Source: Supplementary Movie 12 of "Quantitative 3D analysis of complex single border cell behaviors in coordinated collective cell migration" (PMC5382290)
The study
The authors film border cell clusters (border cells around two polar cells) migrating between nurse cells in live, isolated Drosophila egg chambers. They segment and track every cell in 3D to measure how single cells behave within the group.

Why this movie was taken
It follows the changing surface of one border cell in a cluster classed as rotating. It is a computed 3D reconstruction from confocal stacks, not raw fluorescence. Cluster cells carried a membrane marker (PH-GFP) and a nuclear marker (histone-RFP); no mutant or drug treatment is described. The coloured object is the analysed cell; the grey surface appears to be the rest of the cluster. Colour shows surface deformation between consecutive time points: hot is positive (extending), cold is negative (retracting). The colour bar runs from about -10 to 50, units not printed. Frames are labelled by time point (2 to 15 in the frames supplied); stacks were taken every 1-1.5 min, exact interval for this movie not given. No scale bar; the direction of migration is not labelled.

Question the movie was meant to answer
Where and when does the surface of a single border cell extend or retract while its cluster is in this mode?

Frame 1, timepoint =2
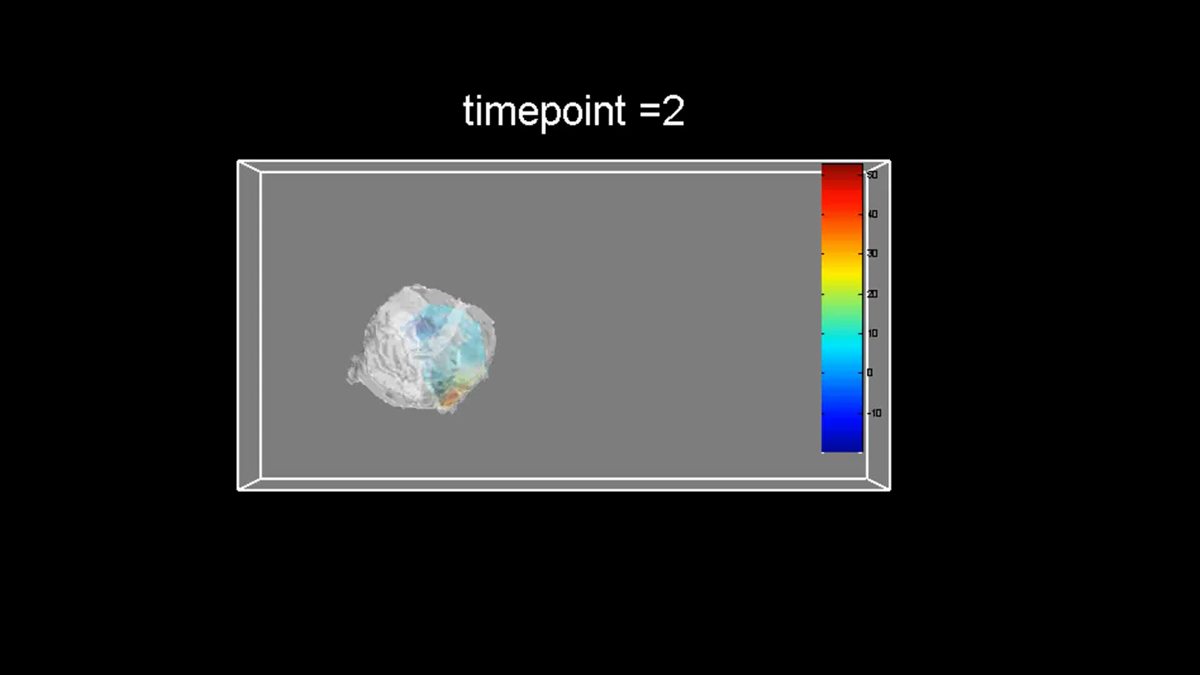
A border cell cluster is a small migrating collective: several motile border cells carry two non-motile polar cells, whose secreted JAK/STAT ligand keeps their neighbours migratory. From other work, the cluster squeezes between nurse cells toward the oocyte, guided by PVR and EGFR ligands. These receptors activate Rac and so bias actin protrusion, while myosin provides contractile force (PMC6718686) and E-cadherin gives grip. In later migration border cells alternate their positions in the cluster (PMC8129793). The authors recognise rotating mode by turning of the polar axis, the line through the two polar cells, so a tracked cell may be carried round by the group as well as crawl within it. This movie asks how one cell's surface extends and retracts meanwhile.

At time point 2 the cluster is compact and rounded, and the tracked cell sits on one flank, partly buried behind its neighbours. Its activity is already polarised: strong extension, roughly 30-40 on the scale, is confined to a small patch at its outer tip, while most of its surface shows values near zero or weakly positive. A patch toward the opposite end, overlapping neighbouring cells, is slightly negative, suggesting mild retraction. The outer patch is probably a short actin-based protrusion, although displacement of the whole cell as the cluster turns could give a similar pattern. A small projection on the cluster's far side suggests that another cell is protruding too.

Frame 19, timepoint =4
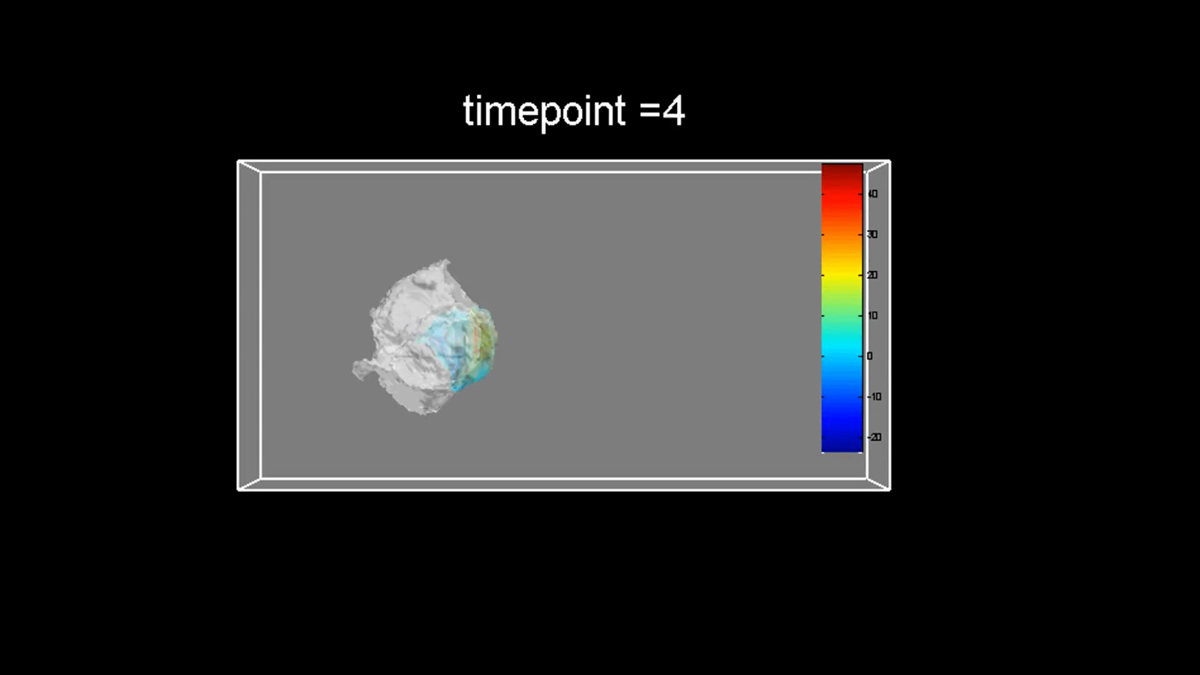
The cluster is turning as a body, and the tracked cell swings outward with it instead of sustaining its first protrusion. Over two intervals, probably 2-3 min, extension leaves the tip and moves onto the outward-facing flank. At time point 3, small patches near 20-25 sit within a broader, moderately extending area. By time point 4 that activity has become a band along the outer face, mostly about 15-20, and the cell bulges beyond its neighbours. The colour scale is reset at each time point, so I compare values, not hues. The former tip end is now near zero, and the part overlapping neighbours is near zero or slightly negative.

Supplementary Movie 4 shows this same cluster with every cell marked. There the polar axis passes from oblique through pointing at the viewer to lying across the view, and the neighbour that covers the tracked cell moves from the flank toward the middle of the near face. The advancing outer face is therefore at least partly the cell body being carried round the cluster, and need not be one focused, Rac-driven protrusion.

Another cell now extends a pointed projection, while the far-side projection persists, so protrusive activity is shared around the cluster. This suits rotation, where no single leader dominates. Whether cells also slip past one another is not clear.

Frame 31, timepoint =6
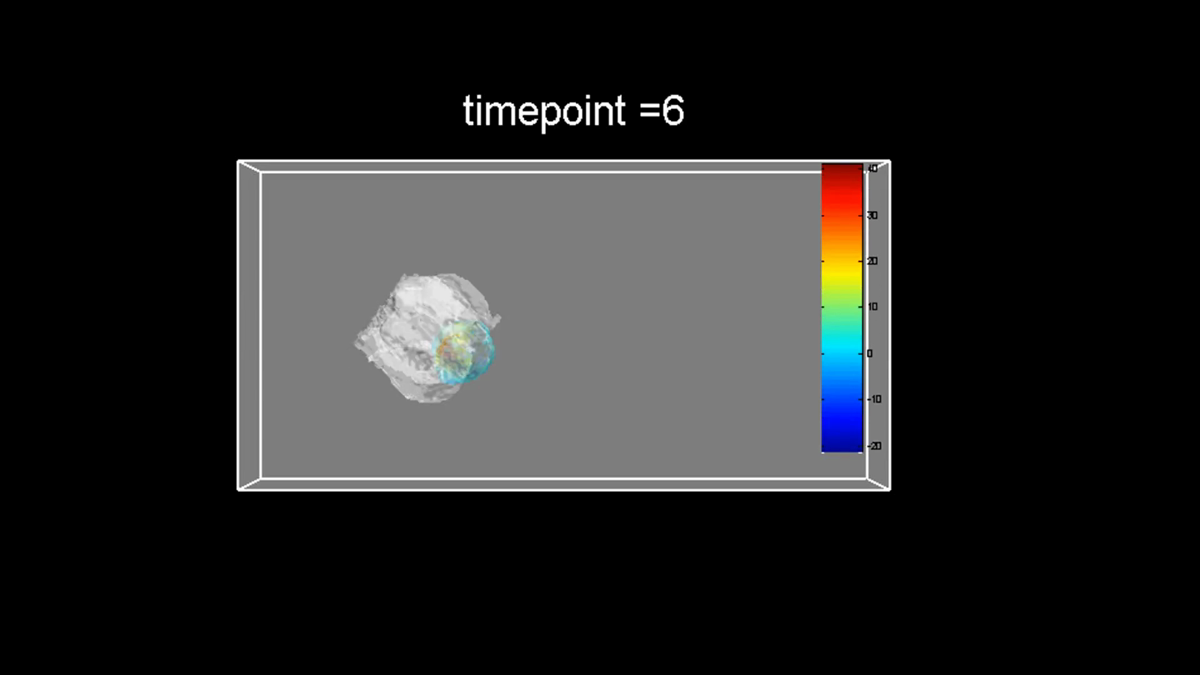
The tracked cell comes round the cluster's flank, and its extension moves from the outward face to the side that overlaps its neighbours. At time point 5 the outer face has fallen to about zero or slightly below and looks indented, while the inner side reads about 10-20, with a patch near 25 at one corner. By time point 6 the cell is rounder and more compact in outline, still extending on its inner half (about 10-25) with a near-zero rim.

In Supplementary Movie 4, which shows the same cluster, the polar axis keeps its direction while the cells spin about it: the neighbour on the near face moves across toward the opposite flank, and the tracked cell follows from the flank toward the near face. Its inner side is thus its front in the direction of turning. It may push or slide along its neighbours there, or simply be carried inward in this view; the weak negative values outside do not exclude such displacement. The rounder outline may reflect cortical tension, but also the cell being seen from a new angle.

The neighbour's pointed projection is gone by time point 5, the far-side one gives way to a blunt corner by time point 6, and a small new one appears beside the tracked cell. Protrusions turn over around the cluster without a stable leader, but exchange of neighbours is not evident.

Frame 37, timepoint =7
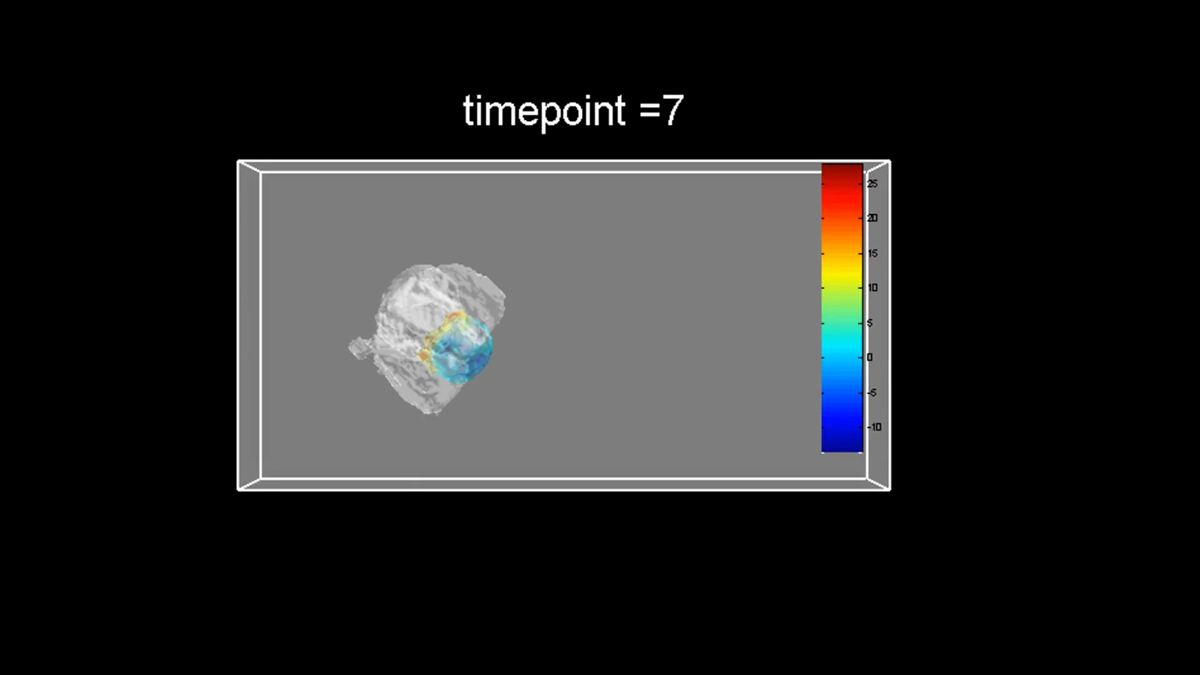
The tracked cell keeps extending into the group but narrows this to an edge, as the turning cluster brings it onto the near face. Extension, which covered the inner half at time point 6, is now confined to a thin, ragged fringe along the border with its neighbours, about 10-20 and strongest at two corners. The rest of its surface is near zero or only mildly retracting, to about -3. The cell is probably spreading a thin margin along its neighbours, with E-cadherin providing grip.

Displacement could contribute, because the cell's centre moves inward in the same direction as the fringe advances. However, its outer boundary barely moves and the fringe is irregular, which favours local extension.

Elsewhere, a thin-necked projection with a knobbed end appears at the far-side corner. In Supplementary Movie 4, which marks each cell of this cluster, the blunt corner at time point 6 belongs largely to one cell and this knob to another, so it is not one cell reshaping a single protrusion. The small projection beside the tracked cell disappears, and another neighbour becomes more pointed. The neighbour that had covered the near face has moved on to the opposite side, with the tracked cell following, so the cluster is rotating as a body; neighbours slipping past one another is not shown.

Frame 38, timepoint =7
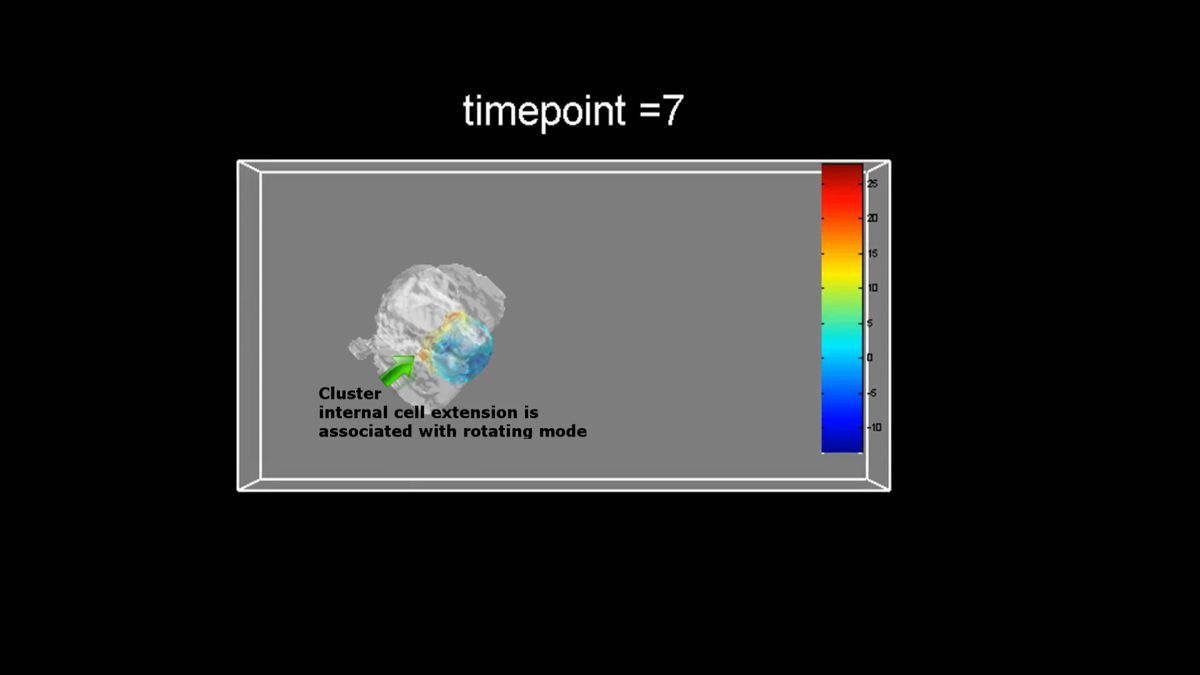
The cluster has not changed: the movie holds at time point 7 while the authors mark the tracked cell's inner corner, where extension is about 15-20, and label it cluster-internal extension associated with rotating mode. They therefore read the fringe as the cell extending into the group rather than out over the nurse cells. The label does not separate active extension from displacement.

In other work, a leader's outward protrusion grips nurse cells and pulls the group forward. An extension directed inward cannot pull in that way. It might let the cell crawl along its neighbours, using E-cadherin contacts for grip, as they turn together. It could equally be a passive result, with the cell filling space or being carried as its neighbours shift. Active crawling needs evidence here, because F-actin and myosin in wild-type clusters are high at the periphery and low at contacts between border cells (PMC7200163), and locally blocking Rac at those contacts had no visible effect (PMC9556596).

Internal extension is not special to rotation: the authors put the same label, with neighbour exchange named as the mode, on a cell of another cluster (Supplementary Movie 10). In a running cluster (Supplementary Movie 11) the leading cell's extension is often at its forward tip. The label states an association, and one cell at one time point cannot show which comes first.

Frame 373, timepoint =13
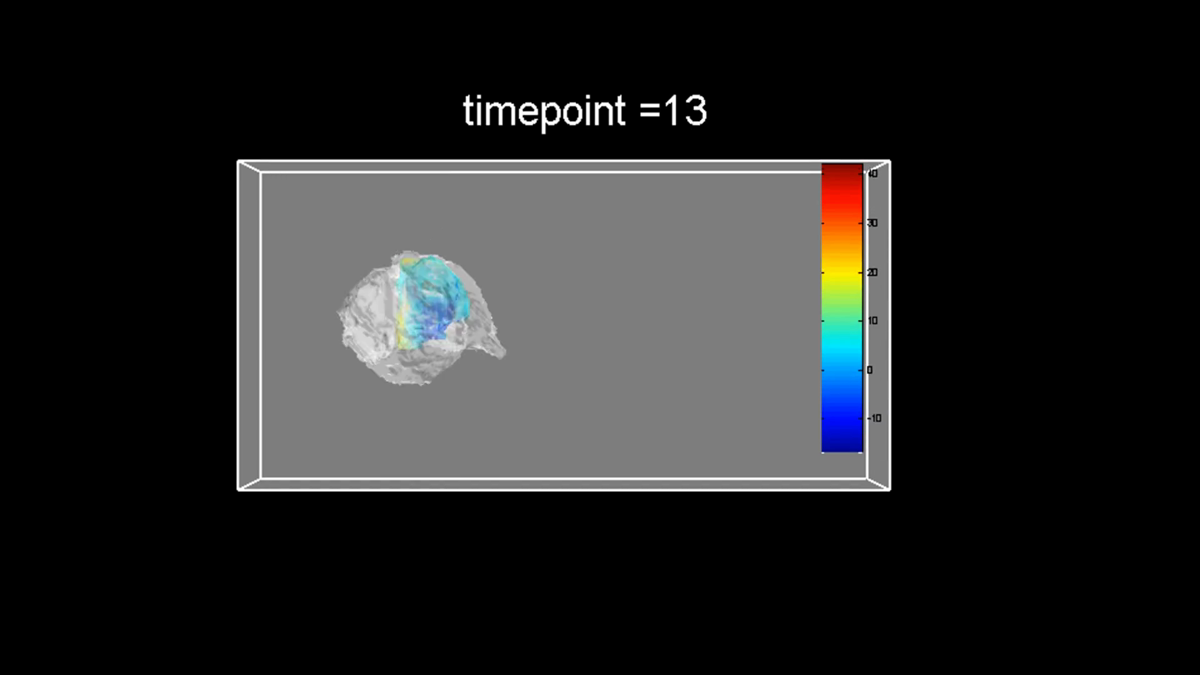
The cluster turns through a large angle and carries the tracked cell with it, while its extension stays mainly on borders with neighbours. Over six intervals, roughly 6-9 min, the cell goes from a rounded body on one flank to a longer outline reaching from the cluster's edge between its neighbours. In Supplementary Movie 4, which shows the same cluster, the polar axis swings about 120 degrees in view over this period. The same visible neighbours stay beside the tracked cell, so whole-cluster rotation explains most of its change of place, and exchange of neighbours is not evident.

At time point 8 the fringe becomes two strongly extending corners joined by an edge (about 15-20), and the opposite outer rim retracts to about -13 to -16. Extension weakens to about 10 at time point 9. At time point 10 it concentrates at one inner corner (about 20-25), which the authors again label cluster-internal extension. It spreads to a band beside a neighbour at 11 (about 7-9), then breaks into patches up to about 15 at 12. By 13 it follows a straight internal edge and the cell's outer corner at about 15-17, while a patch near the deep end retracts to about -5.

This front-and-rear pattern fits crawling along neighbours, with actin extending one margin and myosin withdrawing another. It also fits passive carriage, since extension points roughly where the cell is moving at each step. The straight edge faces the neighbour that bore the knobbed projection at time point 7, now lost; the neighbour that earlier covered the near face has passed round the far side and sends out a tapering projection. The straightness suggests a taut, adherent contact, unless segmentation flattened it.

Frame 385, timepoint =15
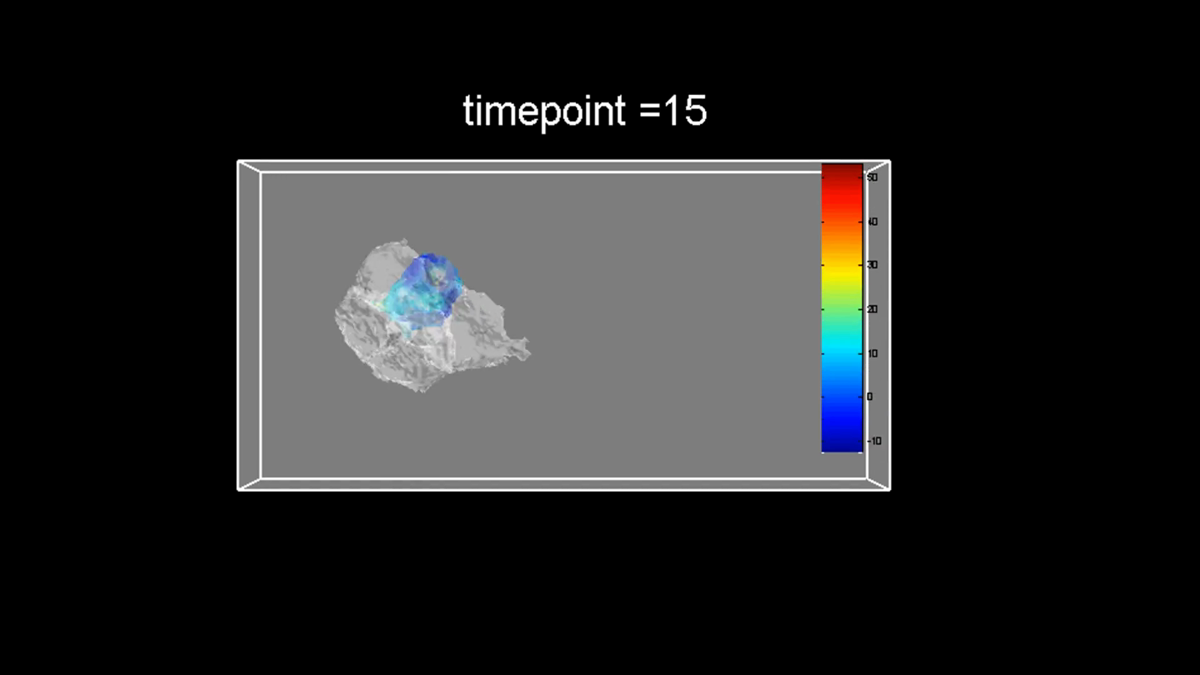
The tracked cell redirects its extension twice, first outward and then back into the cluster. At time point 14 the advance along its straight internal edge stalls; its outer end at the cluster's edge gains about 5-10, while its deep end shortens and retracts by about 5. One interval later the outer end narrows and falls to about zero or slightly below (about -3). The cell now sends a pointed extension between its neighbours, about 10-15 and reaching about 20 at the tip, with a fine second process beside it.

The time point 14 gain points the way the cell is being carried, so it may be displacement. The pointed, branched form at 15 is less easily explained in that way, and the cell is probably wedging into the group by actin-driven extension; neighbours pulling apart could also open space for it. The rapid change argues against steady crawling with a fixed front and rear.

The cluster itself spreads, its outline growing by about a fifth from time point 13: another neighbour bulges out beside the tracked cell, and the one with the tapering projection lengthens it into a forked tip. Supplementary Movie 4 shows the polar axis turning about 30 degrees further by 14 and then holding its direction in view, while two neighbours come from the far side toward the viewer. Internal extension and outward protrusion therefore coexist in different cells of a turning cluster, without clear exchange of neighbours.

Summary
Border cells migrate as a collective around two polar cells. From other work, Rac-driven actin extends their surfaces, myosin contracts them, and E-cadherin provides grip. Here one cell in a rotating cluster repeatedly redirected its extension over 13 intervals, roughly 13-20 min. At time point 2 it extended a focused outer tip (about 30-40), and by time point 4 a broader outward face advanced. At time points 5-6 the outer face stalled and the cell extended on its inner side, which narrowed by time point 7 to a ragged fringe against its neighbours. At time point 8 the inner corners extended (15-20) while the outer rim retracted (about -13 to -16), the clearest front and rear in the movie. Extension then sat at an inner corner at 10, beside a neighbour at 11, and along a straight internal edge at 13. At 14 the outer end gained slightly; at 15 it shrank while a pointed extension entered the group. Supplementary Movie 4 shows this same cluster with every cell marked: it spun about its polar axis at time points 4-7, then the axis itself swung by about 150 degrees in view by 14. The tracked cell was carried from behind its neighbours, round a flank and across the near face, while the cluster made little headway. Other cells' projections came and went, and the cluster spread by the end. Neither the actin nor the myosin role is visible here.

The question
Partly answered. The cell's surface extends outward at time points 2-4, then mainly along borders with its neighbours from 5 to 13 and at 15, with a brief, weak outward gain at 14. Retraction is usually weaker: mild over the body at 7, strong at the outer rim at 8, and at the trailing or deep side at 11, 13 and 14. The authors mark cluster-internal extension at time points 7 and 10. In all 13 intervals extension pointed within about 65 degrees of the direction in which the cell was moving relative to the cluster (mean about 40), so much of the pattern could be a turning cluster carrying the cell. The ragged fringe at 7 and the pointed processes at 15 are the best candidates for local extension. The movie cannot establish that internal extension causes rotation: only one cell is mapped, and the authors give the same label to a cell undergoing neighbour exchange in another cluster (Supplementary Movie 10). In a running cluster (Supplementary Movie 11), the leading cell often extends at its forward tip instead.

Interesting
First, the cell looks small and round at time points 6-7 but larger and longer at 2 and 12-13. Because the whole cluster turned between these times, viewing angle is a likely explanation, and rounding before movement is a weaker one. Measuring its 3D volume and contact area alongside a myosin reporter would separate them.

Second, extension changes from outward to inward as the cell is carried round the flank, in step with the direction of its own movement. Either the cell crawls with its front toward the turn, or it is pulled along by its neighbours. I am confident of the match, not of its cause. F-actin and myosin are normally low at border cell contacts (PMC7200163) and blocking Rac there had no visible effect (PMC9556596), which favours caution about active crawling. Recomputing deformation after removing the cluster's rotation, then blocking Rac in this cell alone, would test it.

Third, a neighbour's tapering projection at time point 13 is longer and forked at 15. In Supplementary Movie 4 that projection has already shortened and blunted by 16-17, and although the cluster then starts to advance with this cell toward the front, the axis keeps turning and another cell later lies further forward. The projection therefore did not make a lasting leader or end rotation, though it may have helped start the advance. Photoactivating Rac in such a neighbour while following the polar axis would test that.

